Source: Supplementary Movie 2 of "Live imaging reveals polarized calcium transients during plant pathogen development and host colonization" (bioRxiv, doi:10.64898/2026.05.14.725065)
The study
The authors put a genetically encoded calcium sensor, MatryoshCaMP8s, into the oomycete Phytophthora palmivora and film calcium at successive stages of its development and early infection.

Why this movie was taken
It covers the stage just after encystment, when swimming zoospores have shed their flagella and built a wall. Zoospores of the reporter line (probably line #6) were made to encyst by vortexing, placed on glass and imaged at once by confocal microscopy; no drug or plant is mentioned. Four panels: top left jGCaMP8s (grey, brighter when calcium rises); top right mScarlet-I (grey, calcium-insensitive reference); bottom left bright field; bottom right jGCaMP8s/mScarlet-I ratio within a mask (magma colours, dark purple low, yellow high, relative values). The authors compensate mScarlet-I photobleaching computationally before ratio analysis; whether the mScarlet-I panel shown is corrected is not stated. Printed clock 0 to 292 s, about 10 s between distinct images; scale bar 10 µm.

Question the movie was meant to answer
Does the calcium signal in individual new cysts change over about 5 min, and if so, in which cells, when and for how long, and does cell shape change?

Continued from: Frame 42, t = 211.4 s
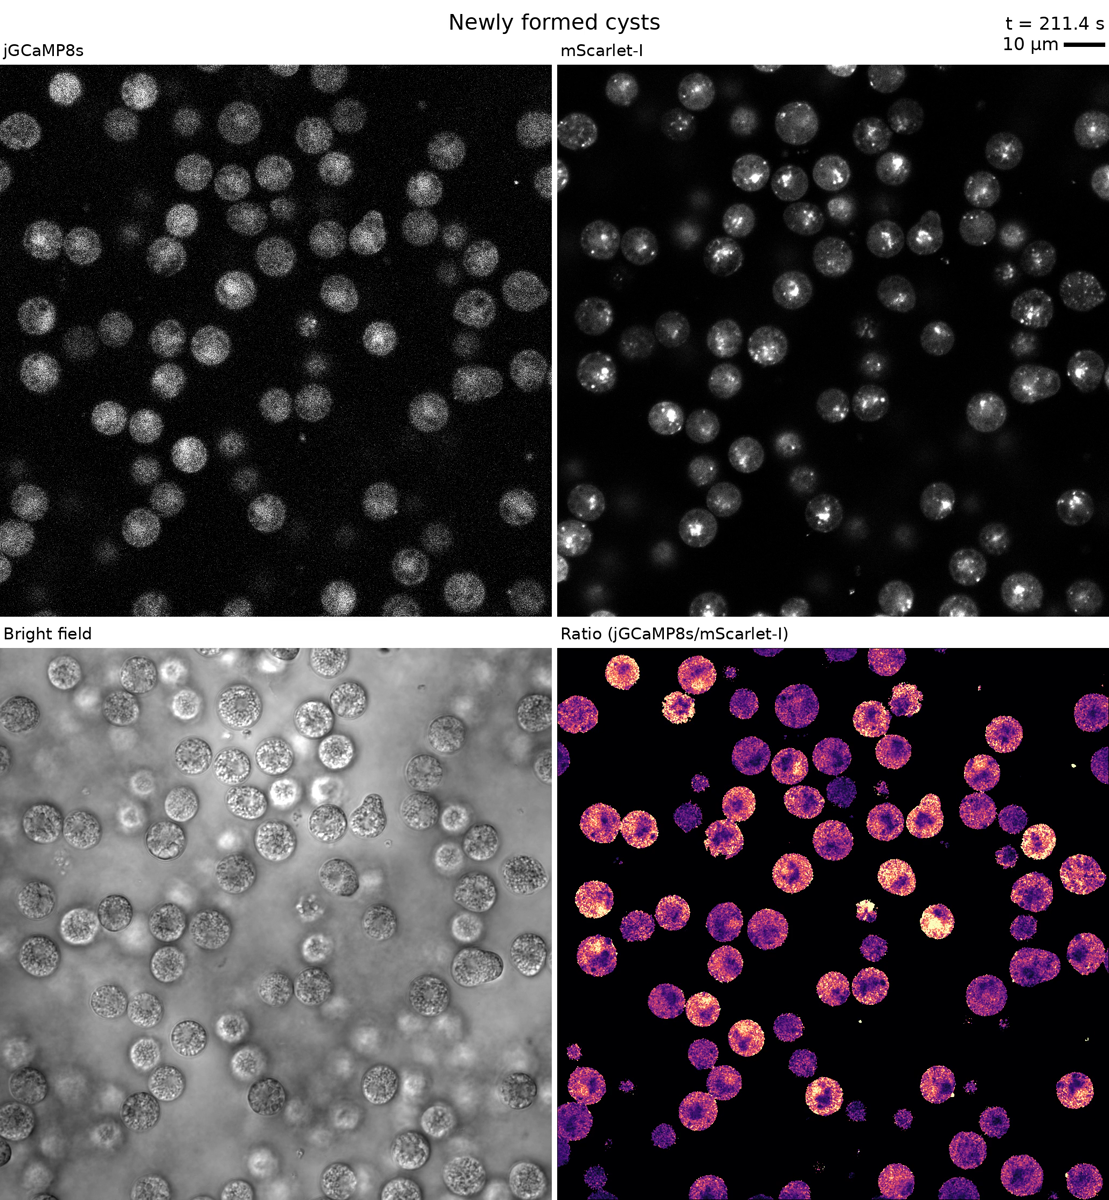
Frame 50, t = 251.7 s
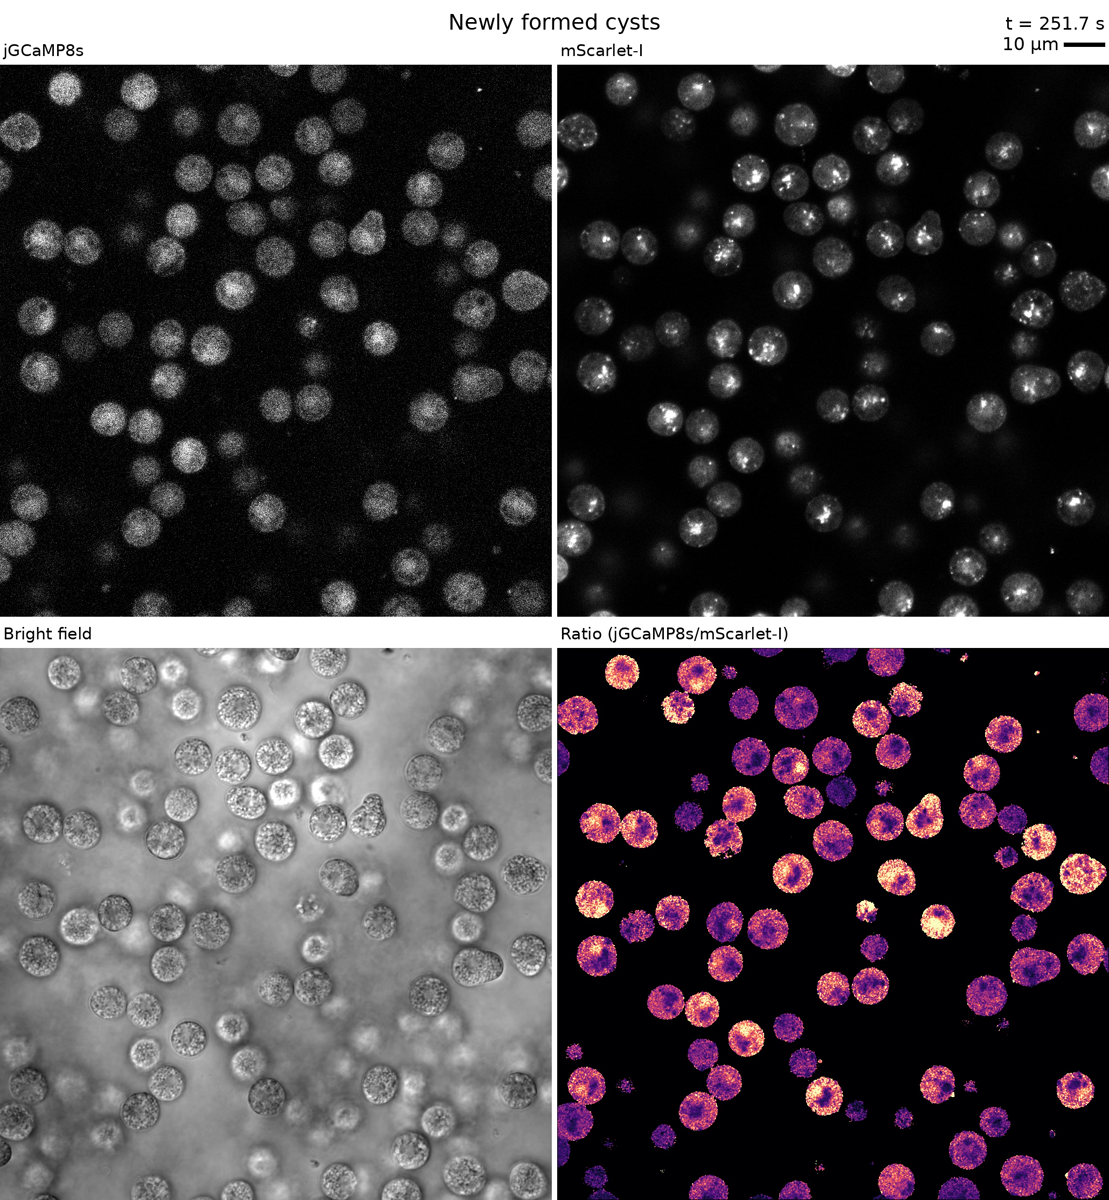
The large cyst at the right edge fires again but no longer clears its calcium. Its jGCaMP8s/mScarlet-I ratio rises from its 211 s low to a high level at 221 s, about 30 s after its last peak. It then dips only slightly through 231 and 241 s and is up again at 251 s. Its jGCaMP8s itself stays well above its earlier troughs while mScarlet-I is dim and steady, so this is sustained calcium rather than a change in sensor amount. Discrete spikes have merged into a raised level with small fluctuations.

Incomplete clearance could leave the cytosol closer to the threshold for channel opening; slower pumping or greater influx are both possible, but the movie cannot separate them.

No other cyst shows a comparably strong new transient. The centre-right cyst's high ratio now changes little, and its jGCaMP8s is almost flat, so it is weak evidence of a raised resting level. Most cysts keep their shape. The right-edge cyst is drawn out toward its outer side, more pear-shaped than at the start, and still shifts between images; this could be wall-limited deformation or a lobed cell rolling. No germ tubes form.

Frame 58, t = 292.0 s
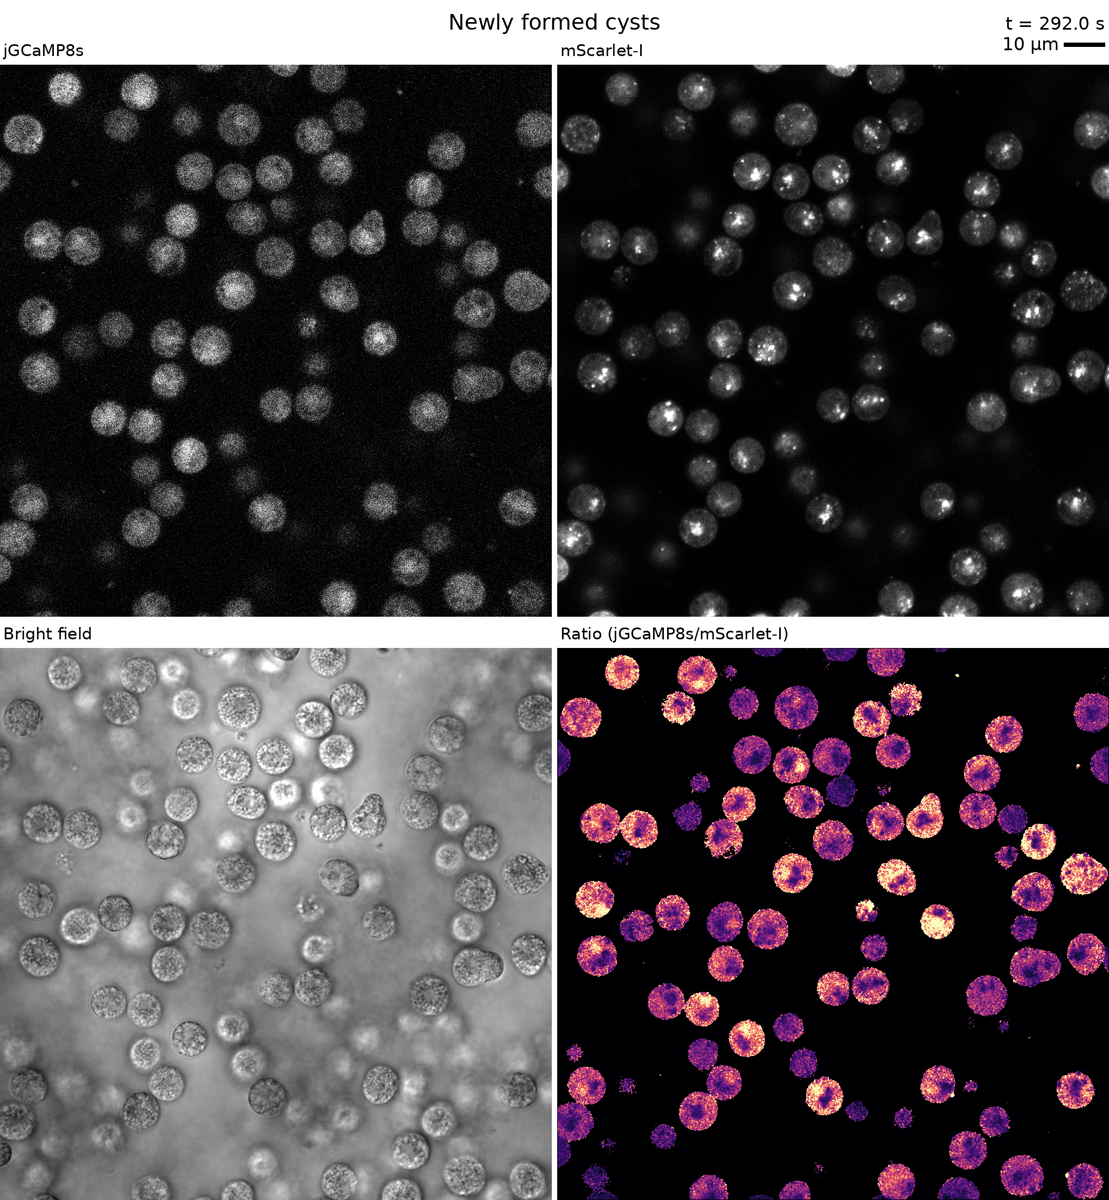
The large cyst at the right edge holds its calcium in a prolonged raised state. Its jGCaMP8s/mScarlet-I ratio stays above its earlier baseline from 251 to 292 s, easing and recovering by only a few percent. Its jGCaMP8s remains about 45% brighter than in its early resting frames while mScarlet-I stays dim and steady, so the plateau is not just fading of the reference. Continued influx or slower extrusion could hold calcium up; the movie ends before showing whether it recovers.

A dim, out-of-focus cyst in the lower centre fires at 282 s: its jGCaMP8s more than doubles for one image without a mScarlet-I rise and is back to baseline by 292 s. New cells are therefore still starting to signal after nearly five minutes, and its immediate neighbours stay quiet. The centre-right cyst remains high, and ratios still differ between neighbours. mScarlet-I clusters keep shifting within cells and no germ tubes emerge.

Over about five minutes, a few cysts signalled asynchronously; one repeated often and another fired twice. Most outlines held, but the repeatedly firing cyst rocked and became pear-shaped. In related oomycetes external calcium promotes cyst germination [PMC4820453]; what these brief signals do remains untested here.

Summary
Young *Phytophthora palmivora* cysts keep cytosolic calcium low, presumably by pumping it out or into stores, and a few interrupt this with whole-cell transients. At 0 s most show a low to moderate jGCaMP8s/mScarlet-I ratio. The large right-edge cyst fires repeatedly, peaking near 20, 40, 70, 120, 151, 171, 191 and 221 s, so its peaks are irregular, 20–50 s apart. From 221 s it no longer clears fully and holds a fluctuating raised state to 292 s. One left-edge cyst fires twice, at 50 and 141 s. The large top cyst fires at 151–161 s, the upper left-edge cyst at 171 s and a dim, out-of-focus cyst at 282 s. jGCaMP8s rises without matching mScarlet-I increases, so these report calcium. Quiet neighbours and scattered timing favour cell-autonomous triggering. The calcium source is unknown. Many cysts drift slowly to higher ratios, largely because diffuse mScarlet-I fades. Cysts form no germ tubes.

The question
Partly answered. Calcium does change in individual new cysts: five give strong asynchronous transients, mostly lasting about 10–30 s; two of them repeat, and one stays raised for at least 70 s. A few others give weak pulses, up about 15%. The right-edge cyst is low at 90.6 s, high at 171.2 s, lower at 211.4 s and raised at 292.0 s. Most outlines hold, including those of the left-edge and top cysts, so transients need no shape change. The right-edge cyst is the exception: it rocks, carries a shifting bulge and becomes pear-shaped, with the largest outline change among 51 whole in-focus cysts measured. Rolling of a lobed cell could explain part of this. Sampling every 10 s could miss brief spikes and blur any rhythm, and one field cannot give a reliable firing fraction.

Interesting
1. The most active cyst is also the most unsettled. Its granules and outline shift between images far more than in most cysts, and the upper left-edge cyst, which also fires, rocks too. Incomplete wall building or weak adhesion could accompany calcium firing, or movement could trigger it mechanically. The movement is clear, the link weak, because two other firing cysts stay nearly still. A wall stain with faster imaging of many cysts would test it.

2. The four in-focus firing cysts are about 10–11 µm wide, against a median of 9.2 µm. Incomplete cleavage could leave extra nuclei or stores that favour firing, but the largest, lobed cyst stays quiet. Confidence is low to moderate. Nuclear staining would test it.

3. Slow ratio increases have two forms. In the centre-right cyst mScarlet-I falls about 40% while jGCaMP8s gains about 12%, so fading explains most of it. In a cyst near the top-left corner jGCaMP8s rises by about half without mScarlet-I loss, so resting calcium may really climb. Meanwhile mScarlet-I clusters brighten in many cysts as the diffuse signal drops. Acidic compartments are likely: in worm lysosomes GFP is quenched but mScarlet is not [PMC10085801]. A calcium-insensitive sensor and an acid-compartment dye would separate bleaching, sorting and calcium.

